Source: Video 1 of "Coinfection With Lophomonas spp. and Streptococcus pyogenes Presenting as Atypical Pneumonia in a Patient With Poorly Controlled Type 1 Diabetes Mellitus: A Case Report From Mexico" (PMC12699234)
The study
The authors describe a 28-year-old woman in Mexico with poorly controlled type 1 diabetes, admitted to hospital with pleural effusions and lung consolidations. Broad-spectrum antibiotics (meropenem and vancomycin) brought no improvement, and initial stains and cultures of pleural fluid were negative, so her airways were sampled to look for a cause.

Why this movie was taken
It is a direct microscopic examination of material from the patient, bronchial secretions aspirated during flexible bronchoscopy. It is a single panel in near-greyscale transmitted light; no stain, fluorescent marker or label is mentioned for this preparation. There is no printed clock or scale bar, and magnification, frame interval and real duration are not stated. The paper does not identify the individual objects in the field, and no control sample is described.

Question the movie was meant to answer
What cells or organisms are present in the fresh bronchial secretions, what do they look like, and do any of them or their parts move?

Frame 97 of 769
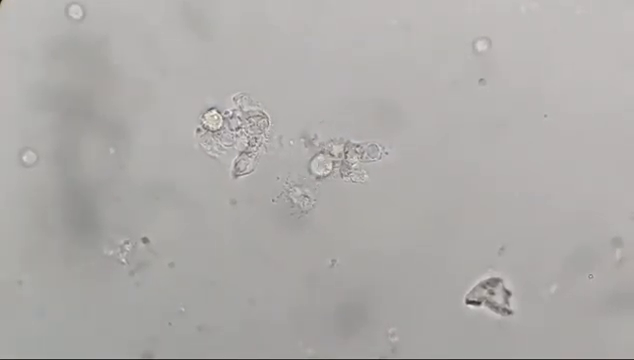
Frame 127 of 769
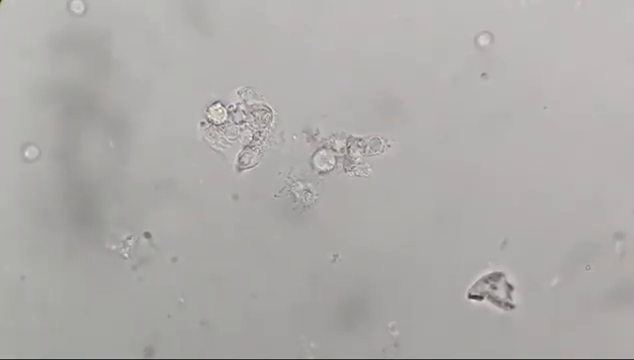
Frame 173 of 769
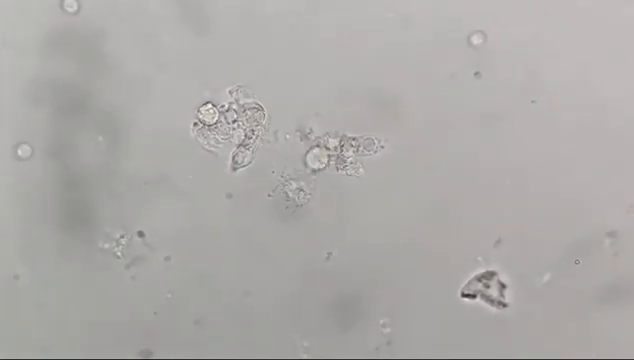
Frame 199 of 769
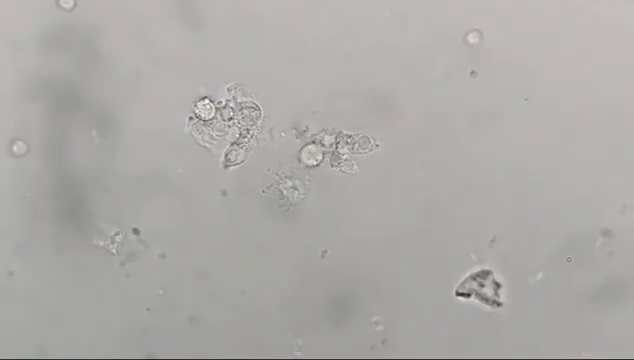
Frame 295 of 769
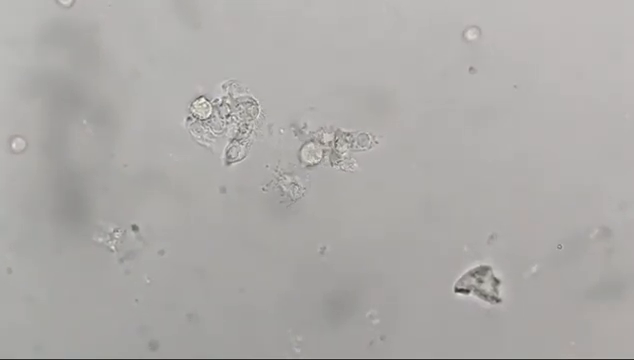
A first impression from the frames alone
Several short hairs beat together and the whole clump turns at the same period. Seen (notes): hairs stand out, sweep toward the tapered cell, lie flat and lift again once per rock of about 4 degrees. Settled debris lacks this rhythm. Inference: the hairs are a living axonemal motor strong enough to turn a multicellular clump held by mucus. This is the movie's most direct evidence for what moves. Established knowledge: airway cilia and the flagella of protozoa such as Lophomonas can look alike in wet mounts. A regular, coordinated stroke along a broad cell edge leans toward a ciliated epithelial cell, but the hair bases are not resolved.

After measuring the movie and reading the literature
Beating hairs rock a cell clump in time
In fluid from a patient's airway, a row of short hairs on one cell swept down and lifted again once every 62 video frames, in each of 10 cycles measured, while the clump carrying it turned back and forth by about 5 degrees at the same period; the regular, comb-like stroke looks more like human airway cilia than the parasite the paper reports, but neither that identity nor that the hairs cause the turning was tested.

What cannot be tested comes first. The movie holds no inhibitor, stain, PCR, scale or clock, so neither what turns the clump nor what the cell is can be proved. A test for hairs leading the turn was run and found no lead. Everything below concerns one hair row on one clump over ten cycles.

The first reader said that hairs on the larger clump beat together and that the clump turns at the same period. Both are there. The clump rocks as one body every 62 frames, by about 5 degrees, and still does so after refocusing. Two debris objects have about one hundredth of that amplitude, and the neighbouring clump rocks every 11 frames instead, which rules out a shaking camera or stage.

With the clump's turning removed, the upper hairs sweep down along the cell and lift again, once per rock. A dragged strand can at most stay still while the rim turns under it. The upper hairs do more: in 10 of 10 cycles they move the opposite way in the laboratory frame, at 0.27 pixels per frame, and return in 10 of 10. This survives four choices of time window. The lower fringe, by contrast, stays nearly still in the laboratory frame, like passive or held strands. So the upper row is active, but not every hair on the flank is shown to be. The turn has the direction expected as a reaction to the stroke; that these hairs cause it remains inference, and hidden cilia may do much of the work.

The paper calls these cells Lophomonas from morphology and motility, without PCR. Figure 3 has an arrow on this cell. Published wet-mount criteria give combed, uniform, rhythmic, synchronous hairs to ciliated epithelium and wavy, uncombed ones to putative protozoa. The row fits the first. Against me, the second arrowed cell is round and also has bristles that change with its 11-frame rocking, correcting my first draft, and another report calls a rhythmic tuft Lophomonas. I put epithelium at 78% for the filmed hair-bearing cell; this says nothing final about the patient.

Cilia turning detached epithelium is known from spinning nasal spheroids, and confusion of cilia with Lophomonas is an old dispute. What is left as new is small: one stroke per rock, measured in one clinical wet mount. High-speed imaging, staining of the same cell, PCR and arrest of the hairs would settle cause and identity.

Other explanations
1. Hairs passive, moved by the turning: about 5% for the upper row (10/10 cycles against); likely for the lower fringe, which keeps still in the lab frame.
2. Upper hairs active, but hidden cilia mainly drive the rock: about 20%. The absence of a lead leaves this open.
3. Camera, stage, flow or focus: under 2%. Debris 0.02-0.03 deg; neighbour at 11 frames. 
4. Aliasing of a much faster beat: about 5%. Even frames were unavailable (a check returned odd ones); smooth postures over about 31 samples per cycle argue against. No conversion to Hz is possible.
5. Lophomonas flagella, the paper's reading: about 20%. For: both arrowed cells are round and carry moving hairs or bristles; reported improvement on metronidazole; another report describes a polar tuft lashing rhythmically. Against: a combed row, regular synchronous stroke, and a partner cell of tapered shape in the clump.

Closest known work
Nearest: PMC3996290 (passages read), BAL wet mounts of 110 patients: combed, uniform cilia with rhythmic synchronous movement mark epithelium, easily confused with protozoa. Same differential; no body rocking in the passages read.
PMC5364668 (passages read): healthy nasal spheroids spin because of their cilia, usually within mucus. Same mechanism; there cultured and spinning, here rocking to and fro. 
PMC4077114 (read): dispute over misdiagnosed cilia, detached ciliary tufts. 
PMC10888071 (passages): uses wet-mount movement to separate the two; cites Li and Gao 2016, which I could not open. 
PMC11930038 (passages): a rhythmic polar tuft called Lophomonas. 
Left as new: only the measured one-stroke-per-rock relation in this one clinical clump.

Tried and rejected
Withdrawn from my first draft: that the second arrowed cell shows no motion of its own. The a check map already had a hot spot at its lower right edge; phase-averaging shows change there locked to 11 frames (amplitude 3.0 against 1.5-1.7 elsewhere on that cell, background 0.07), and bristles change posture. That spot also has stronger edges, so residual registration error could contribute; not proof of a beat.
Block matching of hairs jumped between neighbouring hairs and gave inconsistent net travel; dropped. Shear slopes in a check were biased by NaNs; replaced by a check. A check coherence (0.96) is not used as proof: few cycles, and lower fringe and tapered cell also reach 0.98-0.99 with tiny motion. Tracks in checks fail after about frame 650; end re-tracked in a check. A speck between clumps was too noisy as a flow tracer.

